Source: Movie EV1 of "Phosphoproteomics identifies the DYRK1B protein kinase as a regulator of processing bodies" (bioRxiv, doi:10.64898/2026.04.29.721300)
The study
The authors look for proteins whose phosphorylation changes when the protein kinase DYRK1B is expressed in human cell lines. They follow up with biochemistry, fixed-cell and live imaging to examine the kinase and processing bodies, which are cytoplasmic membraneless assemblies of RNA and protein involved in translational repression and RNA turnover.

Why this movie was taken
It is the live-cell part of the localisation experiments, otherwise done on fixed cells. PaTu 8988T human pancreatic cancer cells were transiently co-transfected with DYRK1B-GFP (green) and mCherry-DDX6 (apparently shown in magenta; the colours are not stated for the movie). DDX6 is an RNA helicase used as a processing body marker. No drug treatment is described. Single merged panel, confocal imaging on a Leica STELLARIS without STED depletion. 43 frames; the printed clock runs from 0 to 302 s, so about 7 s apart if evenly spaced. No scale bar is visible.

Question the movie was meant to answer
Where is DYRK1B-GFP in living cells relative to mCherry-DDX6, and how do the two signals behave over time?

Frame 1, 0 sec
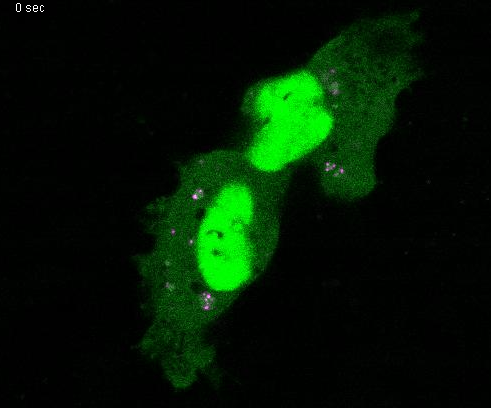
These two pancreatic cancer cells divide DYRK1B-GFP between two compartments, with most of the kinase in the nucleus and a thinner pool throughout the cytoplasm. DYRK1B is a kinase that autophosphorylates a tyrosine as it folds and then phosphorylates serines and threonines on its substrates. It carries a bipartite nuclear localisation signal, and GFP-DYRK1B was also mainly nuclear in HeLa cells [PMC5526990]. The nuclear signal is near the top of the display range, so the true ratio cannot be read. Small gaps inside the nuclei are probably nucleoli or parts of them that hold little kinase. The upper cell's nucleus is deeply lobed, or may be two overlapping nuclei.

In the cytoplasm, mCherry-DDX6 marks processing bodies. From other work, DDX6, 4E-T and LSM14A are all needed to form these condensates [PMC5291280], which hold repressed mRNAs and decay factors. Here the bodies are few, some solitary and others in tight groups near the nucleus, as though neighbours were tethered or crowded together.

The movie asks whether cytoplasmic kinase joins these bodies and stays with them. Several bodies have pale centres carrying both signals, and the group below the lower nucleus shows GFP about a third brighter than the cytoplasm around it, so DYRK1B appears concentrated there rather than merely seen through diffuse signal. Both proteins are overexpressed, and one frame cannot show whether they move together.

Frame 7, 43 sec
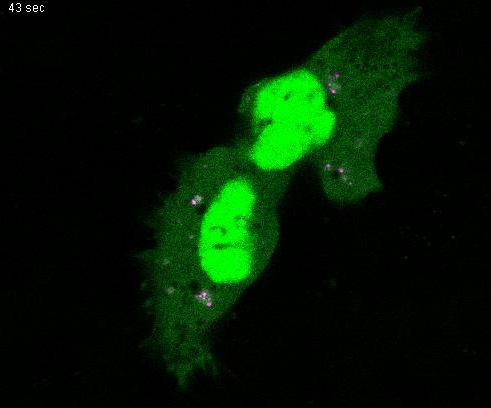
The processing-body clusters hold together over these 43 s while their members shift, as expected of loosely tethered condensates jostled by the cytoplasm. In the lower cell, the two clusters flanking the nucleus persist as their bright DDX6 spots rearrange. In the upper cell, the lower group spreads into more widely spaced spots around a round kinase-poor space that appears among them from about 36 s, probably a vesicle or vacuole entering the section or pushing between them. No fusion or splitting can be followed with confidence.

Pale patches carrying both signals stay with the clusters, which favours DYRK1B associating with them over chance overlap. I would refine my earlier "pale centres": the overlap also lies beside the brightest DDX6 spots, so DDX6 is unevenly concentrated. GFP is bright at those spots too, but video compression blends the channels at this scale, so the kinase's own fine arrangement cannot be resolved.

Two solitary bodies beside the lower nucleus fade, one within about 14 s. They probably left the optical section rather than dissolved, since that nucleus also changes outline: a kinase-poor cleft lengthens inside it, and its end next to the lower cluster is indented at about 21–36 s and smooth again by 43 s.

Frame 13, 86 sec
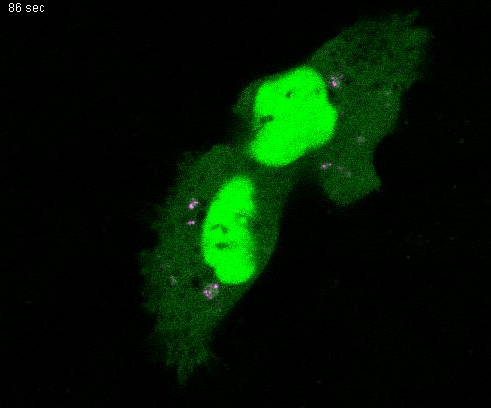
The processing-body clusters keep their places near the nuclei while individual bodies shift and drift through the optical section. Beside the lower cell's upper cluster, a faint body becomes a bright DDX6 spot by 64 s, briefly resolves into two, and then lies slightly farther away. It could have budded from the cluster, but a dim spot was already nearby, so a body moving into focus is more likely. This fits focus, rather than assembly or dissolution, as the cause of much of the fading and brightening. The upper cell's lower group also dims and partly returns, with the kinase-poor space shifting among its members.

The cluster below the lower nucleus now shows bright DDX6 spots around a paler patch carrying both signals, strengthening the idea that DDX6 is unevenly distributed within a cluster that also holds kinase. A few solitary pale bodies persist without bright DDX6 spots, so composition may differ between assemblies, although defocus could contribute. The nucleus is indented again near this cluster at 86 s, now on its side, as its outline or position shifts; nothing here shows that one causes the other.

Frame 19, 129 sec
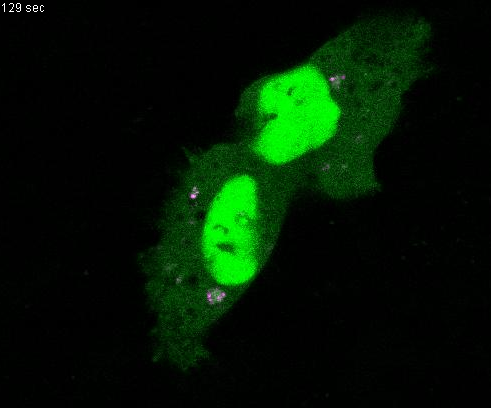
The processing-body clusters keep kinase and helicase together as they move. The lower cell's upper cluster, DDX6-bright spots with adjoining pale overlap, drifts along the nucleus by roughly a fifth of the nuclear width and stays compact. Such co-movement favours physical association over chance overlap, though it cannot show whether DYRK1B exchanges with the cytosol. The separate body beside it stays behind and dims from about 108 s, leaving a pale trace; that fits drifting out of focus, but gradual loss of DDX6 is not excluded.

The cluster below the lower nucleus fills out between 115 and 129 s into a broad patch carrying both signals, with DDX6 spots at its border; in its core, GFP reaches nearly twice the cytoplasmic level. Spots border a pale patch in the upper cell's cluster too, so the arrangement recurs. The upper cell's lower group loses most of its DDX6 signal within 7 s, too abruptly for likely dissolution, and remains faint.

The nuclear notch closes by 100 s although the cluster stays close by, so the cluster alone does not explain it. From 108 s the lower cell's margin shows a thin spike, probably a filopodium.

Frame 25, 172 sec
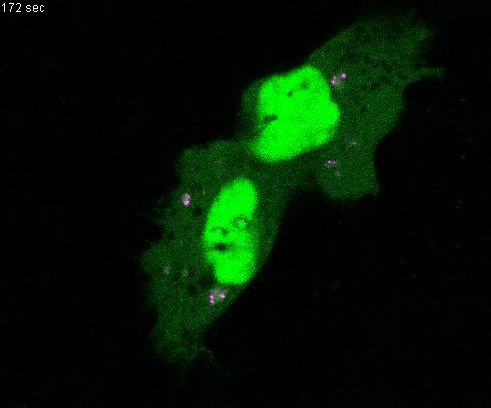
The processing-body clusters still carry kinase and helicase together as they move, with no sign of the two proteins separating. This is clearest below the lower nucleus, where at 136–165 s a broad patch holds about 40% more GFP than the cytoplasm around it and bright DDX6 spots sit along its border. The lower cell's upper cluster drifts away from the nucleus, stretches, then compacts between 158 and 165 s. A faint DDX6 spot trailing it is no longer separate by then. It may have rejoined the cluster, but overlap or loss of focus would look the same, so I would not call it fusion. Two bright DDX6 spots still border a pale overlap patch in the upper cell's cluster, and that cell's lower group regains some DDX6 signal, supporting focus rather than dissolution.

The lower nucleus is notched again at 172 s, within 7 s, and a space with roughly half the cytoplasmic kinase signal now fills the notch. A vesicle or vacuole pressing into the nucleus is therefore a likely cause, though a fold crossing the optical section remains possible.

The cell edges remain active: the upper cell extends a narrow protrusion from about 136 s, while a spike on the lower cell shortens, probably through local actin remodelling. The lower cell's tail also continues to draw in.

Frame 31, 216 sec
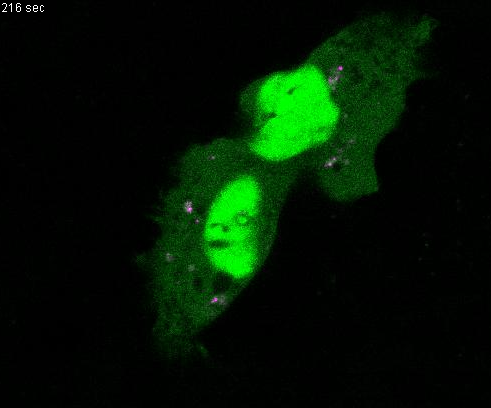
The processing bodies keep rearranging without kinase and helicase parting: pale patches carrying both signals still adjoin the bright DDX6 spots in each main cluster. The cluster below the lower nucleus changes most, shrinking from a broad patch with several DDX6 spots to one bright spot beside a faint pale area by 216 s; leaving the optical section would explain this, and nothing shows dissolution. In the lower cell's upper cluster, which slides back along the nucleus, a small DDX6 satellite is distinct at 180 s, dims within 7 s and is clear again at 216 s. Repeated recovery fits a body bobbing through the optical section, so the possible rejoining I raised earlier now looks unlikely, assuming this is the same body.

The kinase-poor space in the nuclear notch appears to shift along the nuclear end from 180 s and by 194 s lies between the nucleus and the lower cluster, as the notch disappears and that end of the nucleus tapers. It is probably a vacuole or large vesicle that excludes cytosolic DYRK1B, and it may help displace the shrinking cluster. A similar space lies among the bodies of the upper cell's lower group, so organelles may help position them.

The upper cell largely withdraws its side protrusion by 216 s while another corner extends.

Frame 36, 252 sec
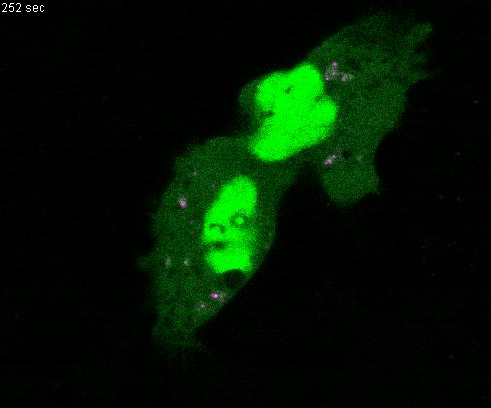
The processing-body clusters loosen and regroup while keeping kinase and helicase together. The upper cell's upper cluster enlarges by 230–237 s into a pale patch carrying both signals with DDX6 spots at its edges, and a smaller companion with its own DDX6 spot and pale part adjoins it. By 244–252 s the companion lies farther from the nucleus, beside the main patch, which still shows several DDX6 spots. The cluster may have divided, or two bodies that overlapped may have moved apart; either way, each carries both proteins. The cluster below the lower nucleus vanishes at 237 s and partly returns within 7 s, later with a second body nearby, again favouring focus over dissolution.

The lower nucleus now bears a concave dent where the kinase-free space meets it. The dent deepens from about 230 s, strengthening the idea that a vacuole or large vesicle presses on the envelope. By 252 s the nuclear section is about a fifth smaller than at 129 s, so a shift in focal plane could contribute. A cleft also appears in the upper nucleus at 252 s, consistent with its lobed shape.

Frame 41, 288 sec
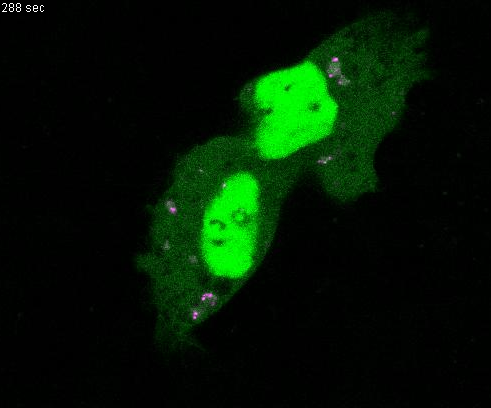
The processing bodies now show their internal arrangement most clearly: DDX6 concentrates in small bright spots around paler material carrying both proteins. Below the lower nucleus, two bodies sharpen from 259 s, and from about 266 s one bears an arc of DDX6 spots around a paler centre, which persists at 288 s. The upper cell's main body remains a pale patch edged by DDX6, and its companion stays distinct, clearly apart at 266–273 s and closer again by 280 s. This weakens my picture of merely tethered small condensates; DDX6-rich domains on a larger shared assembly now seem equally plausible. The lower cell's upper body moves toward the cell margin with its DDX6 spot and pale part still joined, further favouring physical association.

A DDX6 spot also appears against the lower nucleus at 280–288 s, probably a cytoplasmic body drifting into focus.

The lower nucleus rounds out and regains section area as its dent and the kinase-free space recede, while the upper nucleus's cleft becomes an enclosed gap by 259 s. These changes could reflect relaxing indentations or a shift in the optical section.

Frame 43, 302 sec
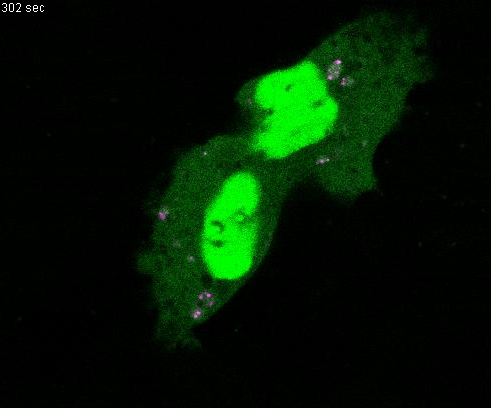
The processing bodies end the movie with DYRK1B and DDX6 still together, and with DDX6 unevenly arranged within them. Below the lower nucleus, the arc of DDX6 spots opens into a ring of discrete spots by 302 s. Its centre now looks less pale, so I cannot tell a shared kinase-containing core from small condensates around cytoplasm or a vesicle. The upper cell's main body is easier to read as one assembly, with DDX6 spots at its ends and pale material carrying both signals between them; its smaller companion still lies beside it.

The lower cell's side body barely moves until 295 s, then shifts toward the cell margin by nearly a fifth of the nuclear width within 7 s, with its pale part still attached. The DDX6 spot against the lower nucleus is gone by 295 s, as expected of a body passing through focus.

The upper nucleus's gap lengthens toward the nuclear edge without clearly reopening, so a fold crossing the optical section and an internal kinase-poor region both remain possible.

Across five minutes the association persists, but kinase turnover within the bodies remains unmeasured; photobleaching recovery would test it.

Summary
DYRK1B-GFP stays mainly in the nuclei of both cells throughout, with a thinner pool filling the cytoplasm. DDX6 marks a few processing bodies, mostly in clusters beside the nuclei. From other work, DDX6 helps assemble these condensates together with 4E-T and LSM14A [PMC5291280]. Pale patches carrying both signals adjoin or lie among DDX6-bright spots from 0 s.

The clusters persist while their members rearrange. The lower cell's upper cluster drifts along the nucleus by 129 s and nears the cell margin by 302 s, its pale part still attached. The cluster below the lower nucleus forms a broad patch by 129–165 s, shrinks by 216 s, disappears at 237 s and returns, showing DDX6 spots in an arc from 266 s and a ring at 302 s. The upper cell's main cluster enlarges by 237 s and a companion carrying both proteins becomes distinct beside it, remaining to the end. Much of the fading and return probably reflects movement through the optical section; I saw no certain fusion, splitting or dissolution.

Meanwhile cell edges extend and withdraw, and the lower cell's tail shortens.

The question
The movie answers most of this. DYRK1B-GFP is mostly nuclear, with less in the cytoplasm, in every frame. Some cytoplasmic kinase concentrates with DDX6-marked bodies: averaged over whole clusters and their borders, GFP is typically 20–30% above the surrounding cytoplasm, and in the core of the lower cluster at 129–151 s it is nearly double. The nuclei show almost no mCherry signal, so GFP bleeding into the DDX6 channel does not explain the overlap. The two signals move together for five minutes, which favours association over chance.

Display scaling and compression make these values approximate, and no GFP-only control excludes passive entry. Both proteins are overexpressed; in other work, mutant GFP-DYRK1B formed clumps near the nucleus whereas the normal protein was evenly spread and mainly nuclear [PMC5526990], so aggregation should be excluded. The movie does not show kinase exchange, kinase activity, or any effect of DYRK1B on the bodies.

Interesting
First, DDX6-rich spots repeatedly border paler material carrying both proteins (129–172, 237, 302 s). This could mean subdomains within one assembly, or small condensates around another structure. I am fairly confident of the DDX6 pattern but not its cause. The spots are richer in DDX6 but need not be poor in kinase, since GFP is bright there too and compression blends the channels at that scale. Uncompressed two-colour super-resolution imaging with a second processing-body marker would test it.

Second, a kinase-poor ring in the lower nucleus encloses kinase signal (clearest at 252 s). It may be a nucleolus whose interior holds kinase, or out-of-focus nucleoplasm. I am confident of the ring but unsure of its identity. Nucleolar markers such as fibrillarin and NPM1, with z-stacks and a GFP control, would help.

Third, a kinase-poor space fills a notch in the lower nucleus at 172 s and meets a deep dent at 252 s; both have receded by 302 s. Another lies among the upper cell's lower bodies from 36 s. Vacuoles or large vesicles may press on the envelope and push bodies apart. Confidence is moderate, as focal drift could contribute. Membrane and lamin markers in fast volumetric imaging would distinguish these.

